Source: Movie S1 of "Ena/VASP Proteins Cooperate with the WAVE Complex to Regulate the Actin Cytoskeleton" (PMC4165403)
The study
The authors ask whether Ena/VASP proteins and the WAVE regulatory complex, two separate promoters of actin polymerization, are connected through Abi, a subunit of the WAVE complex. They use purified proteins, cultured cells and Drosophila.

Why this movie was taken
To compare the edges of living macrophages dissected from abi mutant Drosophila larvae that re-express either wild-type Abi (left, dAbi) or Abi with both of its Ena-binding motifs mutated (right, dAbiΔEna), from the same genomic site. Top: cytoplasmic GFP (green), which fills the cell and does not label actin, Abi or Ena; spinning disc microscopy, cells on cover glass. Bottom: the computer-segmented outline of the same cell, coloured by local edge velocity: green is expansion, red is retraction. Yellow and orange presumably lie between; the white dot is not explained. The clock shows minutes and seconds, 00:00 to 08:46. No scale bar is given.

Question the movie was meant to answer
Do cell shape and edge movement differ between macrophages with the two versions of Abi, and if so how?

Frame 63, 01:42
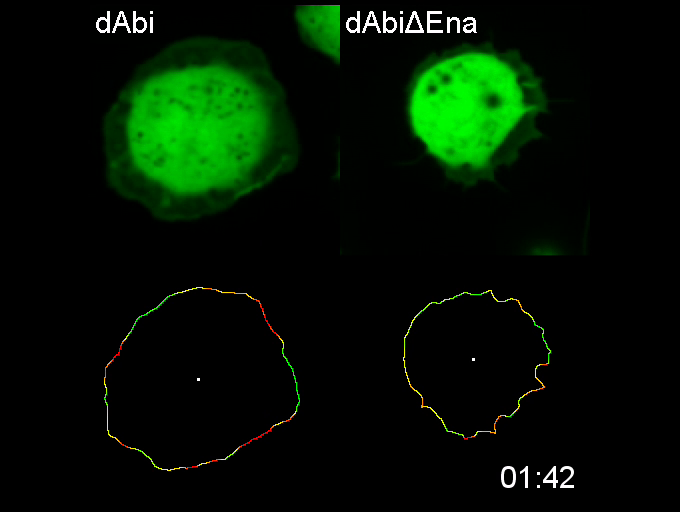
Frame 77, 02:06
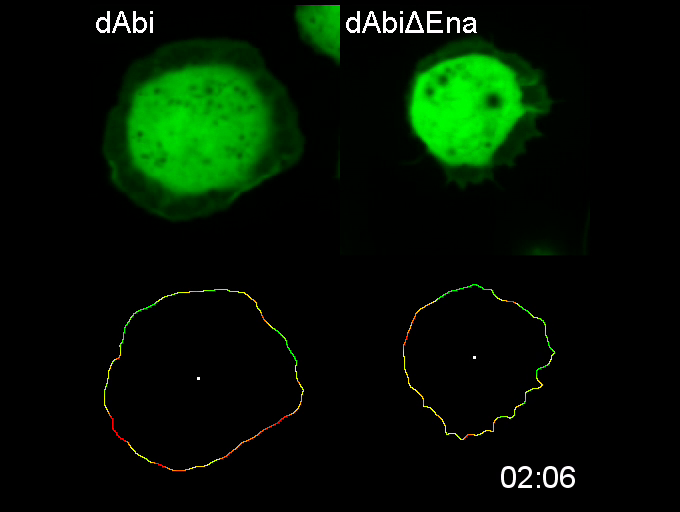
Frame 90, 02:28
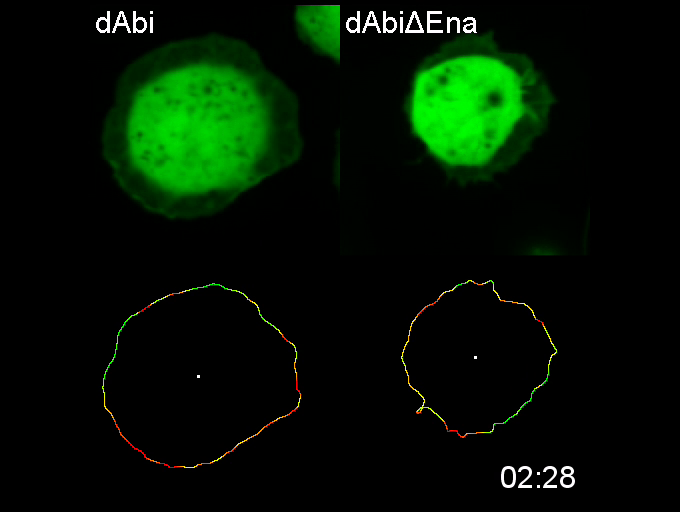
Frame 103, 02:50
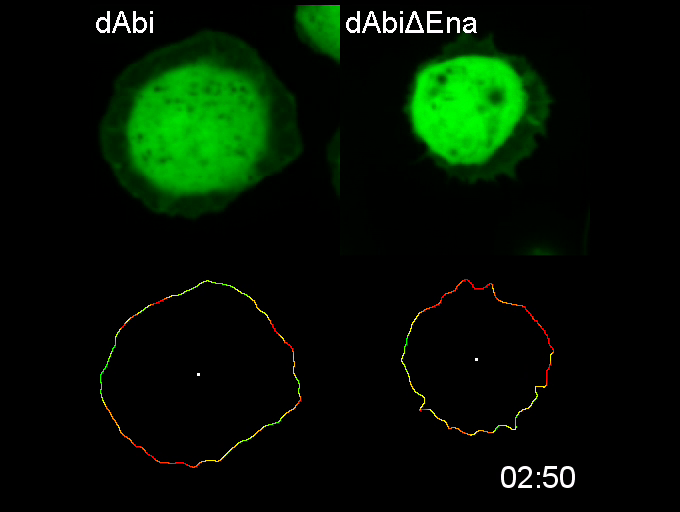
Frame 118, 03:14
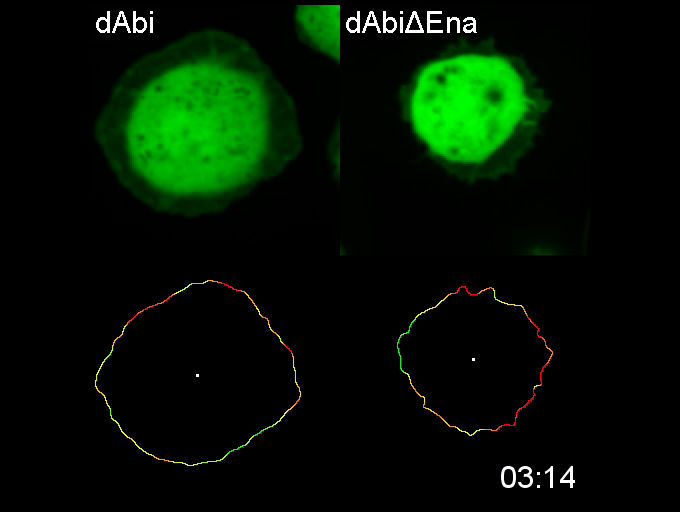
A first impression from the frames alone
Protrusion and trailing withdrawal circulate round the dAbi rim in one sense for about five minutes. Seen: advancing sectors repeatedly pass to the neighbouring stretch counterclockwise as displayed, with withdrawal following, on both flanks, while the body does not rotate. The mutant also passes protrusion sideways (about 04:04, 06:30) but without a steady sense. Established: WAVE complexes can form self-limiting travelling waves. Inference: the edge may hold a rotating excitable wave whose regularity needs a wide sheet or the Abi-Ena link. A single cell, and exceptions such as the left flank at 02:50, limit this.

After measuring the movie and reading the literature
Edge bulges creep sideways, but not steadily round
In one fly macrophage, patches of advancing and withdrawing edge creep sideways, with 11 of 15 moving patches going counterclockwise over about five minutes; that bias is within chance, no patch goes round the cell, and sideways-moving edge bulges are a known behaviour.

The claim needs three tests: is the sideways motion real, is one sense commoner than chance, and does it differ by genotype? The first passed. The second and third did not, and repetition in other cells cannot be tested, as there is one cell per genotype and no other movie.

A spread macrophage advances and withdraws its edge in patches, and in the wild-type Abi cell these creep sideways. I removed duplicate frames, segmented the GFP afresh and mapped edge velocity by angle and time. The authors' outline colours agreed (r=0.87). The body turned only 3 degrees, and threshold, centre and arc-length choices made no difference. On average withdrawal follows behind a counterclockwise-moving protrusion, as the first reader saw.

The single sense is much weaker than described. In the claimed five minutes 11 tracks moved counterclockwise, 4 clockwise and 27 hardly moved (11 of 15, p=0.12). The spectral excess (+0.37) arises in 7.5 per cent of achiral surrogates, or 17 per cent once the choice of window is allowed for. The longest run in the window covered 36 degrees; the longest in the whole movie went clockwise, 57 degrees. Drift was near zero at lower right, and the sign was nominally opposite before and after. In favour, the excess sits mainly in one four-band pattern with a 7:1 ratio. The test is also weak: a planted wave as strong as the background was found in 78 per cent of runs, one at 0.7 of it in 37 per cent. So a handed state is unproven rather than excluded.

The mutant cell showed no steady sense (4 against 6 tracks), but the two cells do not differ (p=0.61) and the mutant held a 60-degree counterclockwise run, longer than any in the wild-type Abi cell. Nothing here supports a role for the Abi-Ena link.

The best account is ordinary lateral membrane waves with a chance or brief counterclockwise majority. The paper reports 'stable and periodic' protrusions and used the velocity-map method of a 2006 paper on lateral membrane waves, but Figure 6 plots only circularity and a histogram slope; neither supplement adds direction. The nearest paper I opened, PMC3914813, describes waves round spreading cells and a lamellipodium circling a Drosophila cell after PAK3 loss, attributed to excitable actin. I could not open the original reports.

The cause is untested: this GFP labels no cytoskeletal protein.

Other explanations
1. A genuine temporary one-sense wave train, about four bands at about 0.5 deg/s. For: k=4 ratio about 7:1 and autocorrelation ridge, segmentation-independent, trailing withdrawal. Against: p=0.075, or 0.17 after window choice; longest track 36 deg; weak lower half; opposite nominal sign outside; longest run in the movie is clockwise. Untested in any other cell. Probability 0.19.
2. Artefact of body rotation, drift, duplicate frames or segmentation. For: a few px of centre drift, duplicates, Kalman filtering. Against: 3 deg body rotation; unchanged with moving centre, arc length or threshold. Probability 0.04.
3. Regularity needs the Abi-Ena link (an add-on, not exclusive). For: mutant drift near zero, 4 CCW and 6 CW. Against: 1 cell each, genotype difference p=0.61, the mutant holds the longest CCW track (60 deg). Probability 0.05.
4. Still settling after plating. Shown: dAbi edge speed falls 0.11, 0.075, 0.035 px/s. It may explain the fading, not the handedness. Probability as the cause of handedness 0.02.

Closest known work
Nearest opened: PMC3914813 (passages), model and review. Says a variety of spreading cells have lateral waves travelling around their circumference, bulges move laterally in different directions, and a lamellipodium travels around a circular Drosophila cell after PAK3 depletion; attributes such behaviour to excitable actin. Differs: no macrophage, no Abi-Ena test. What is left as new: only that it is seen in 1 Abi-rescued larval macrophage, with an unproven CCW excess.
- Döbereiner et al. 2006, Phys Rev Lett: not found in the open collection, not opened; known from title and citing text. Same: sideways edge waves and map method. Whether handedness was scored there is unchecked.
- PMC2714956, Asano et al. 2009: tried, not open; known only as described in PMC3914813. Same: protrusion circling a round Drosophila cell. Differs: one lamellipodium after PAK3 loss.
- PMC6432709 (passages), Ena and fly macrophage lamellipodia; PMC9201722 (passages), hemocyte Arp2/3 protrusions: no lateral wave in the passages read.
- PMC7380942 (passages): Rac/Rho waves along migrating cells; different geometry.
- PMC7239657 (title and abstract only): Ena/VASP loss perturbs lamellipodia.

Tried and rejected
- Filling the authors' outlines as masks failed in some frames (a check mutant, a check both cells); the r=0.05 and -0.04 in a check reflect those bad fills. Own GFP segmentation plus outline colours used instead.
- Body rotation, drift, threshold, coordinates, display lag and duplicates as causes: rejected.
- Sub-windows: only 260-420 s, modes 2-8, reached p=0.037, uncorrected among 24 tests.
- A full lap or whole-rim circulation: not supported.
- My first draft read 50-60 deg CCW runs in dAbi off the plot; measured, the longest in the window is 36 deg. Corrected.
- A genotype difference: not supported (p=0.61).
- Missing tests that cannot be run: more cells per genotype; tagged WAVE, Ena or actin.

